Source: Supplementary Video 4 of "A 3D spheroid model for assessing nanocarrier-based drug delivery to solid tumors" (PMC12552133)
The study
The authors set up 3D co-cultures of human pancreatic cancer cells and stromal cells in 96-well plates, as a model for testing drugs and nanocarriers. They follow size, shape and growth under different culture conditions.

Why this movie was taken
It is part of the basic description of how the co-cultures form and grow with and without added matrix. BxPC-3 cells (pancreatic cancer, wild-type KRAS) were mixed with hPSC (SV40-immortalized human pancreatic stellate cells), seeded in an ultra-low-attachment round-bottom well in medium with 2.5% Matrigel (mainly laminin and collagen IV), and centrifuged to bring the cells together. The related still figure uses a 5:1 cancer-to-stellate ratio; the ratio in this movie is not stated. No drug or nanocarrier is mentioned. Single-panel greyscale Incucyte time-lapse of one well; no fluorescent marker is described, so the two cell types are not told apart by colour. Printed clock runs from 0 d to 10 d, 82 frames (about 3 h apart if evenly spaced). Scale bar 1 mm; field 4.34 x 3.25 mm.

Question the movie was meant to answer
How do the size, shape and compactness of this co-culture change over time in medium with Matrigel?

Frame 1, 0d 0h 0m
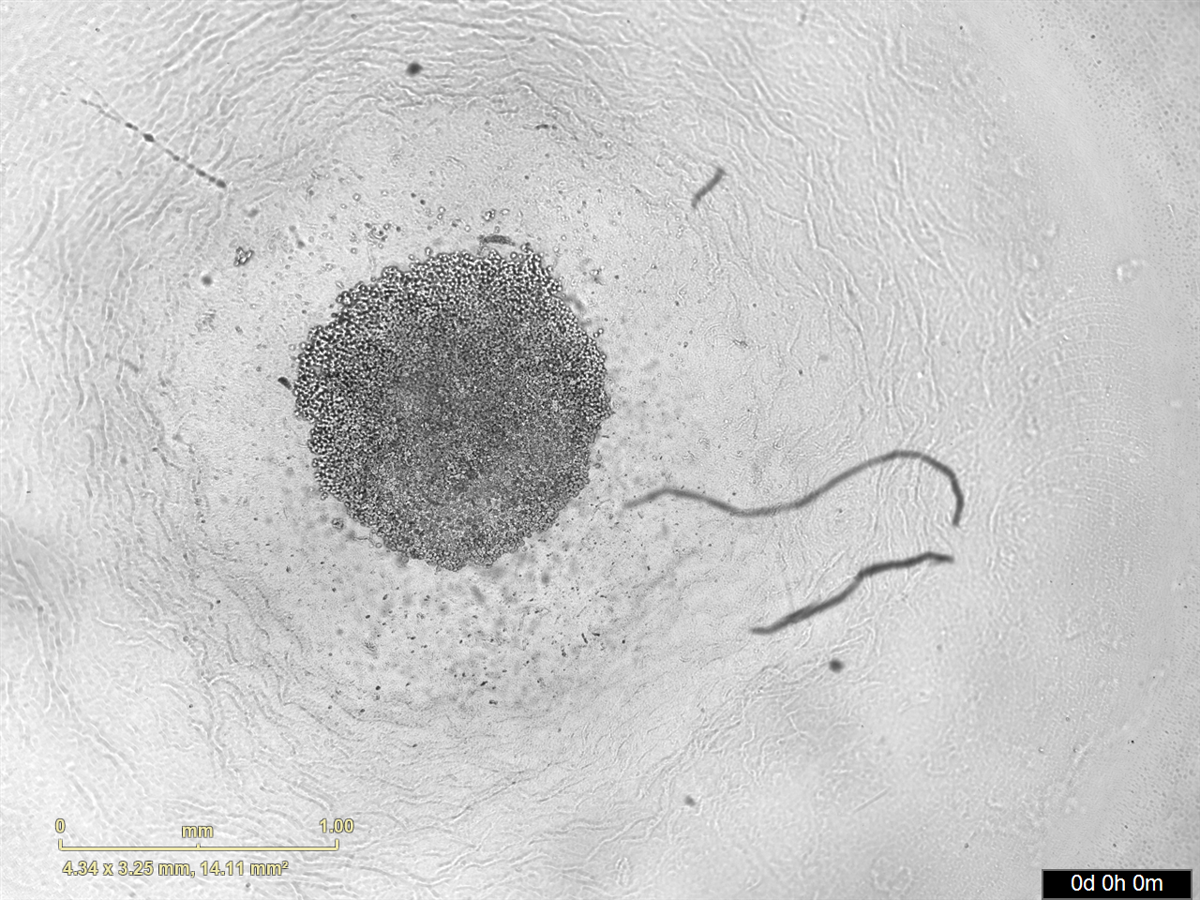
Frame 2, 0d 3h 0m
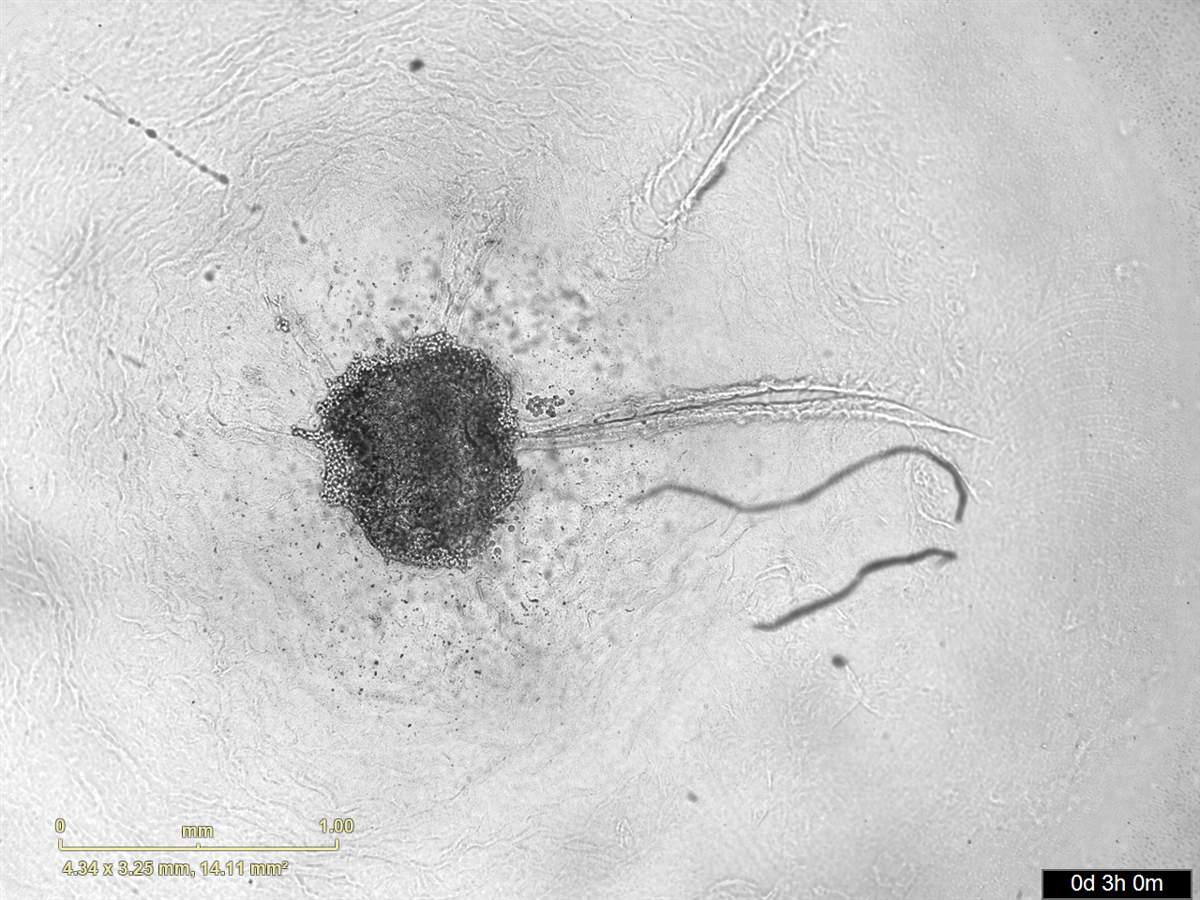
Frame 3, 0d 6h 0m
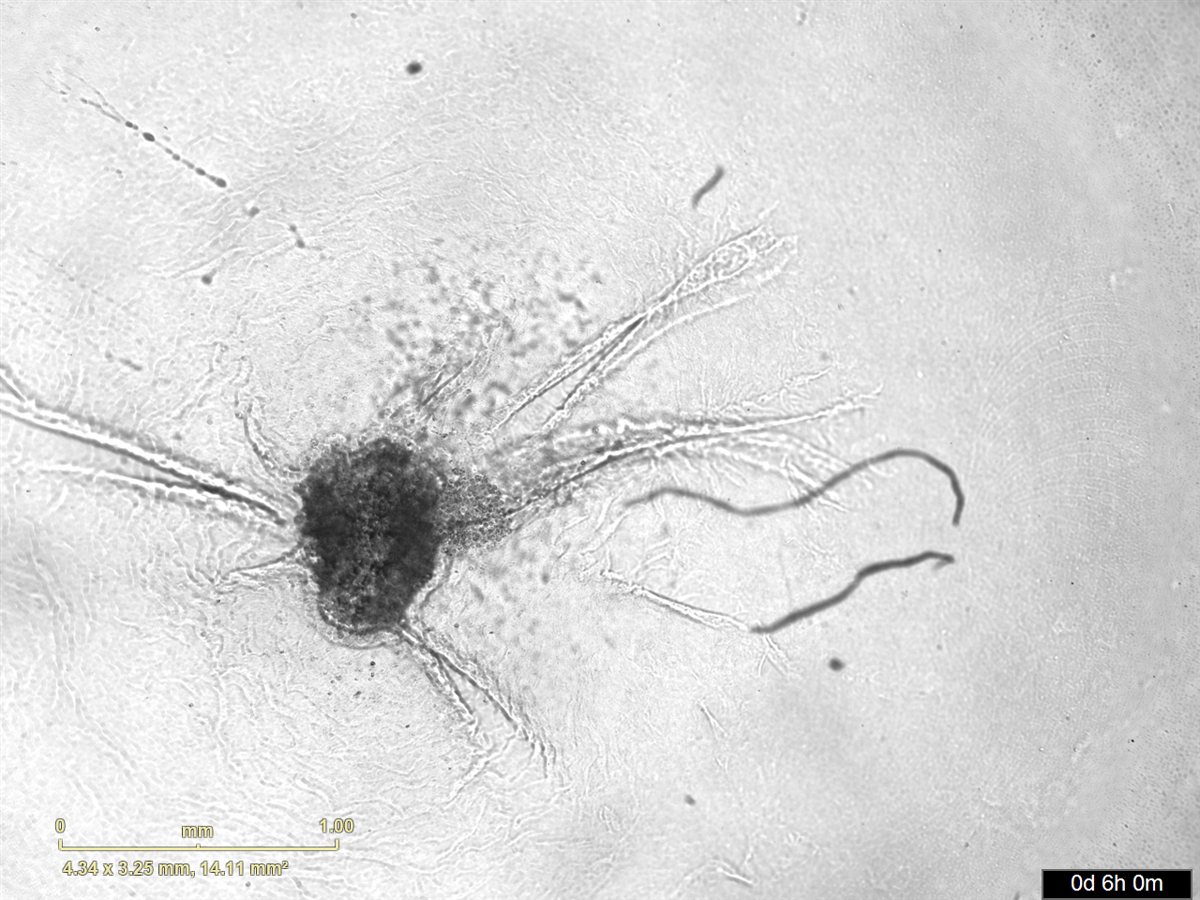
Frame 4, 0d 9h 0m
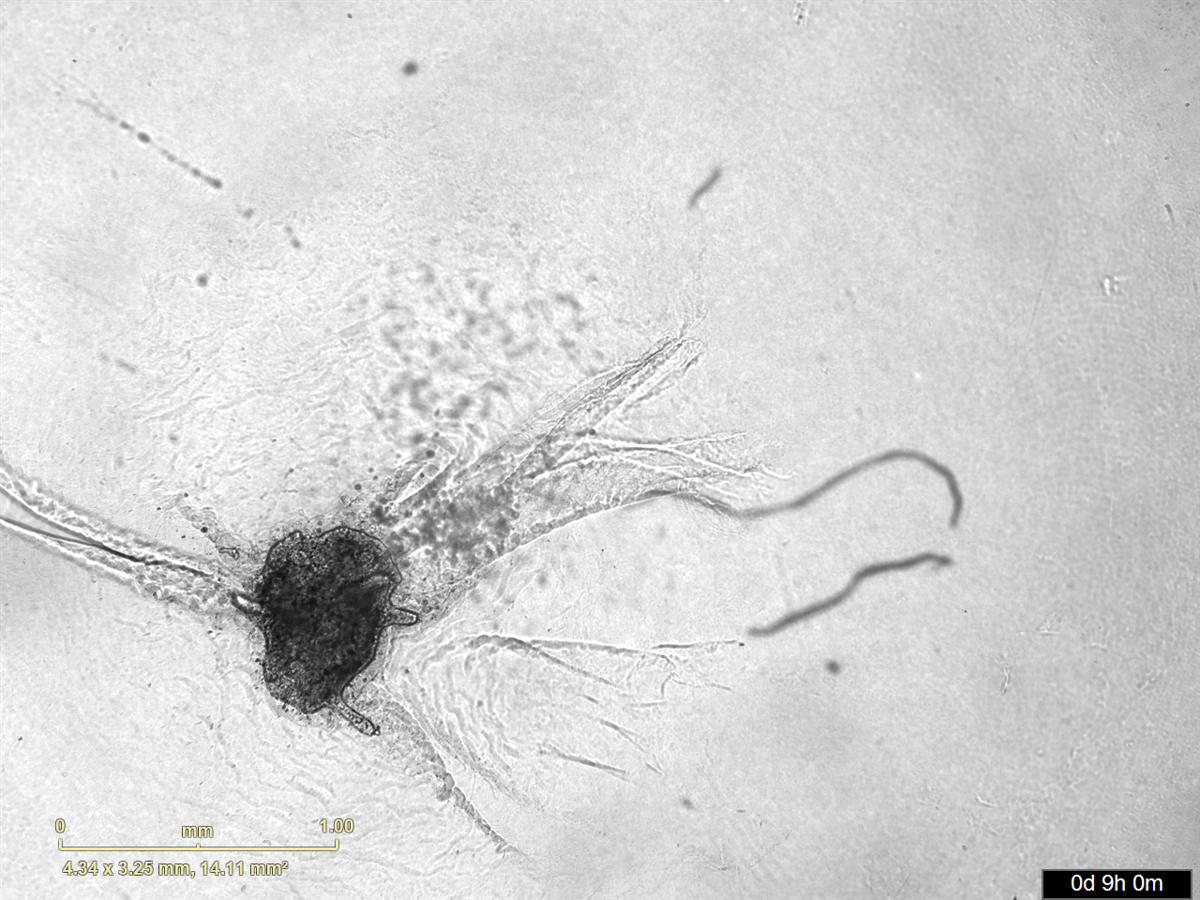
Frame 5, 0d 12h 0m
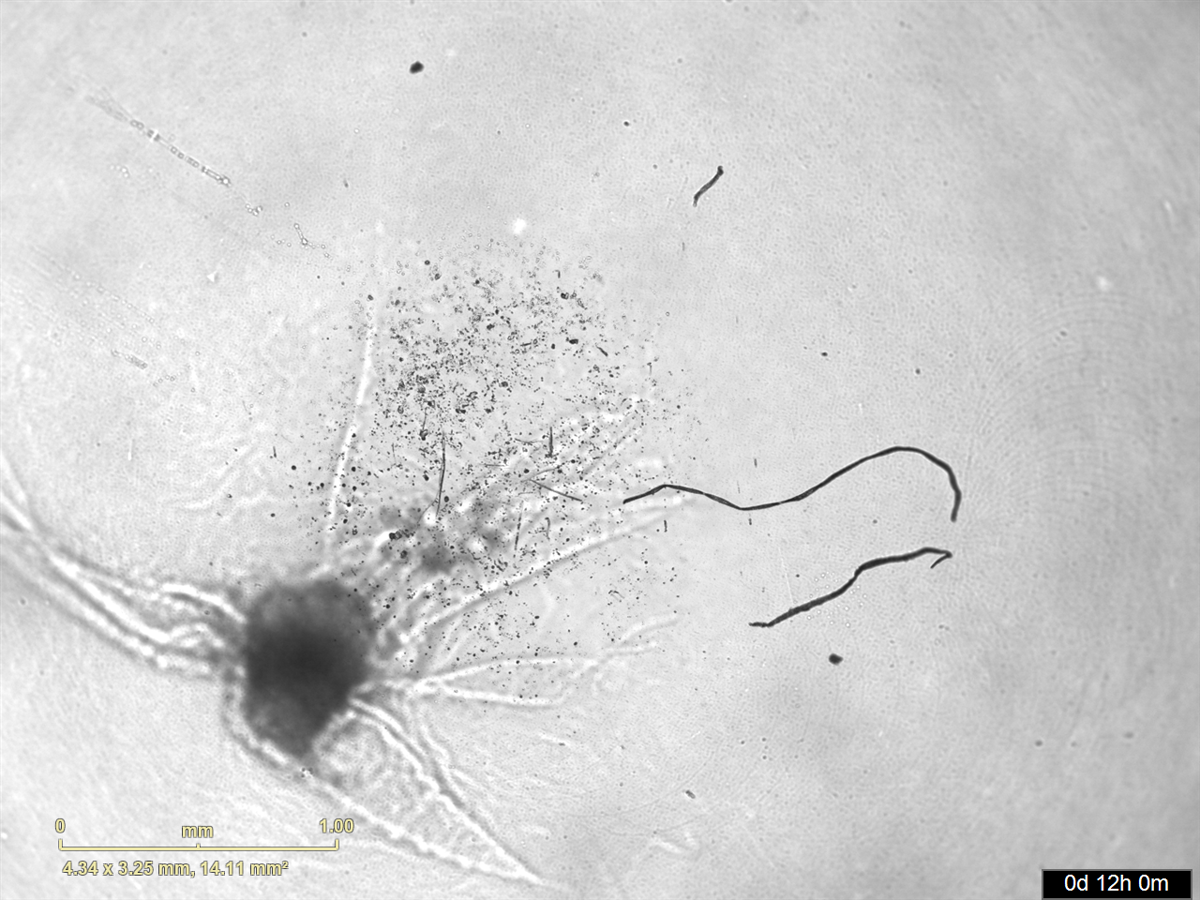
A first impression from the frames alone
Aggregate seems to gather a millimetre-scale matrix film around itself. At 0d 0h fine concentric ripples surround the patch. Pleats over 1.5 mm long then converge on it and their far ends are drawn in, and by about 15 h the far right of the well looks nearly textureless while folds crowd the aggregate. The cells may therefore raise local laminin and collagen IV well above the nominal 2.5% Matrigel, creating their own niche before growth. Focus also changes, so the loss of ripples is not proof by itself, and matrix was not labelled.

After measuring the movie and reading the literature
Tumour cell cluster reels in surrounding gel film
In the one well filmed under this condition, a cluster of pancreatic cancer and stellate cells shrinks in its first hours while the thin film around it, probably Matrigel, slides inward from more than a millimetre away and folds into pleats that end on the cluster.

What is missing comes first: the film was never labelled, there is no cell-free or contraction-blocked well, and only one well of this condition was filmed. The motion is seen; its cause is not tested.

Just after seeding, the BxPC-3:hPSC patch sits inside a film carrying fine ripples that run around it. Within six hours the patch halves in area (0.99 to 0.47 mm²) and the ripples give way to long folds ending on it. The texture index 0.6-1.0 mm from the edge goes from +0.43 (around) to -0.04, and closer in it becomes radial.

The film moves. Between 0 and 3 h, 47 of 47 patches that moved more than 43 µm went toward the aggregate, by a median of 84 µm, from 1.0-1.7 mm away, while marks on the well stayed put. The patches overlap and nearly all lie left of or below the aggregate. The cutoff was chosen after a smaller window proved dominated by jitter. The same test found no inward motion in 0 of 5 other wells' tested intervals, that is, none in any, though A549 with Matrigel was tested only after 8 h. At the upper right, one forked pleat joins the aggregate between 3 and 6 h, its tip coming in by roughly 0.8 and then 0.5 mm.

Focus does not explain this: fixed fibres are about equally sharp at 0, 3 and 6 h, while ripple signal at the top and upper left falls by about half or more. Against the observation, the far right was almost blank from the start, the bottom did not lose signal, and no displacement could be measured after 3 h. Texture and orientation also shift in some other wells, from droplets or scratches, so they are not proof without the motion.

The best account is that Matrigel settles as a thin sheet and the contracting aggregate reels it in. The Matrigel-free BxPC-3:hPSC well shows no such sheet. Passive recoil after centrifugation remains possible. PANC-1:hPSC with Matrigel shrinks as fast without measured film motion, so compaction is not enough. A laminin-rich niche is not shown.

The paper calls this condition large, irregular and variable. Fig. 2A appears to show this well with folds from day 1, undescribed in the passages read. The principle is known: breast cancer spheroids in low-attachment wells draw matrix inward at about 47 µm/h, and endothelial cells condense Matrigel. What is left as new is a pleating sheet in dilute Matrigel during aggregation, in one well: a practical caution rather than a mechanism.

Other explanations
(a) Focus change alone: rejected for 0-6 h (<0.03) by fibre sharpness, blur test and tracked motion.
(b) Passive recoil or settling of a centrifuged film: about 0.12. The 800 RCF, 15 min spin can explain the first concentric ripples. Pleats ending on the aggregate and joining it one after another favour cell pulling, but no cell-free well exists to exclude passive slip.
(c) Film is serum protein, DNA or debris rather than Matrigel: about 0.07. No such film in three Matrigel-free wells, one well each.
(d) Folds are cell processes: <0.05 for the first 9 h. One pleat is present at 3 h before it joins the aggregate, and strands shorten inward. Later fine lines could include cells.
(e) Stage drift: <0.01. Frame 1->2 shift at a fixed mark is about (-4, 2) px, and well marks do not follow the inward field.

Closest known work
Nearest: PMC13768457 (opened). MDA-MB-231 spheroids in ultra-low-attachment 96-well plates; landmark tracking shows centripetal matrix displacement beyond 500 µm, mean 47.1 µm/h (n = 29) in an EHS-derived spheroid-formation matrix. Same: inward matrix motion around an aggregate, similar speed (here about 28 µm/h median). Differs: breast cancer line, no stellate cells, other matrix. Left as new: a ripple-to-pleat sheet in dilute 2.5% Matrigel during initial aggregation, one well.
PMC6327038 (opened): endothelial cells on Matrigel recruit it (bead tracking) into dense, largely permanent regions; actomyosin force implicated. Same: traction condenses Matrigel. Differs: 2D layer, thick gel, beads.
PMC12592637 (opened): 5% Matrigel in low-attachment suspension supports hepatoblast organoids; no gathering of matrix in the passages read.
PMC4920190 and PMC5023948 (not opened; abstract openings): pancreatic stellate cells remodel collagen or matrix by force.

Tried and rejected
Fine-scale texture as readout of film loss: rejected, grain rises in frames 6-8 and masks it. Far-right loss of texture: not present. Small-window displacement: dominated by few-pixel jitter (0->3 h only 54 of 195 patches moving >4 px were inward), so a >43 µm cutoff was set afterwards. Displacement after 3 h: no reliable matches; four large parallel 2->3 vectors are a false match. Automatic pleat reach: invalid in frames 1 and 5, and from frame 6 likely locked to debris, so only frames 2-4 were used. One isolated 503 µm vector in 1->2 is counted in the 47 but not relied on. Ripple index and orientation index alone: both also change in some other wells. The A549 without Matrigel centre was set by hand.

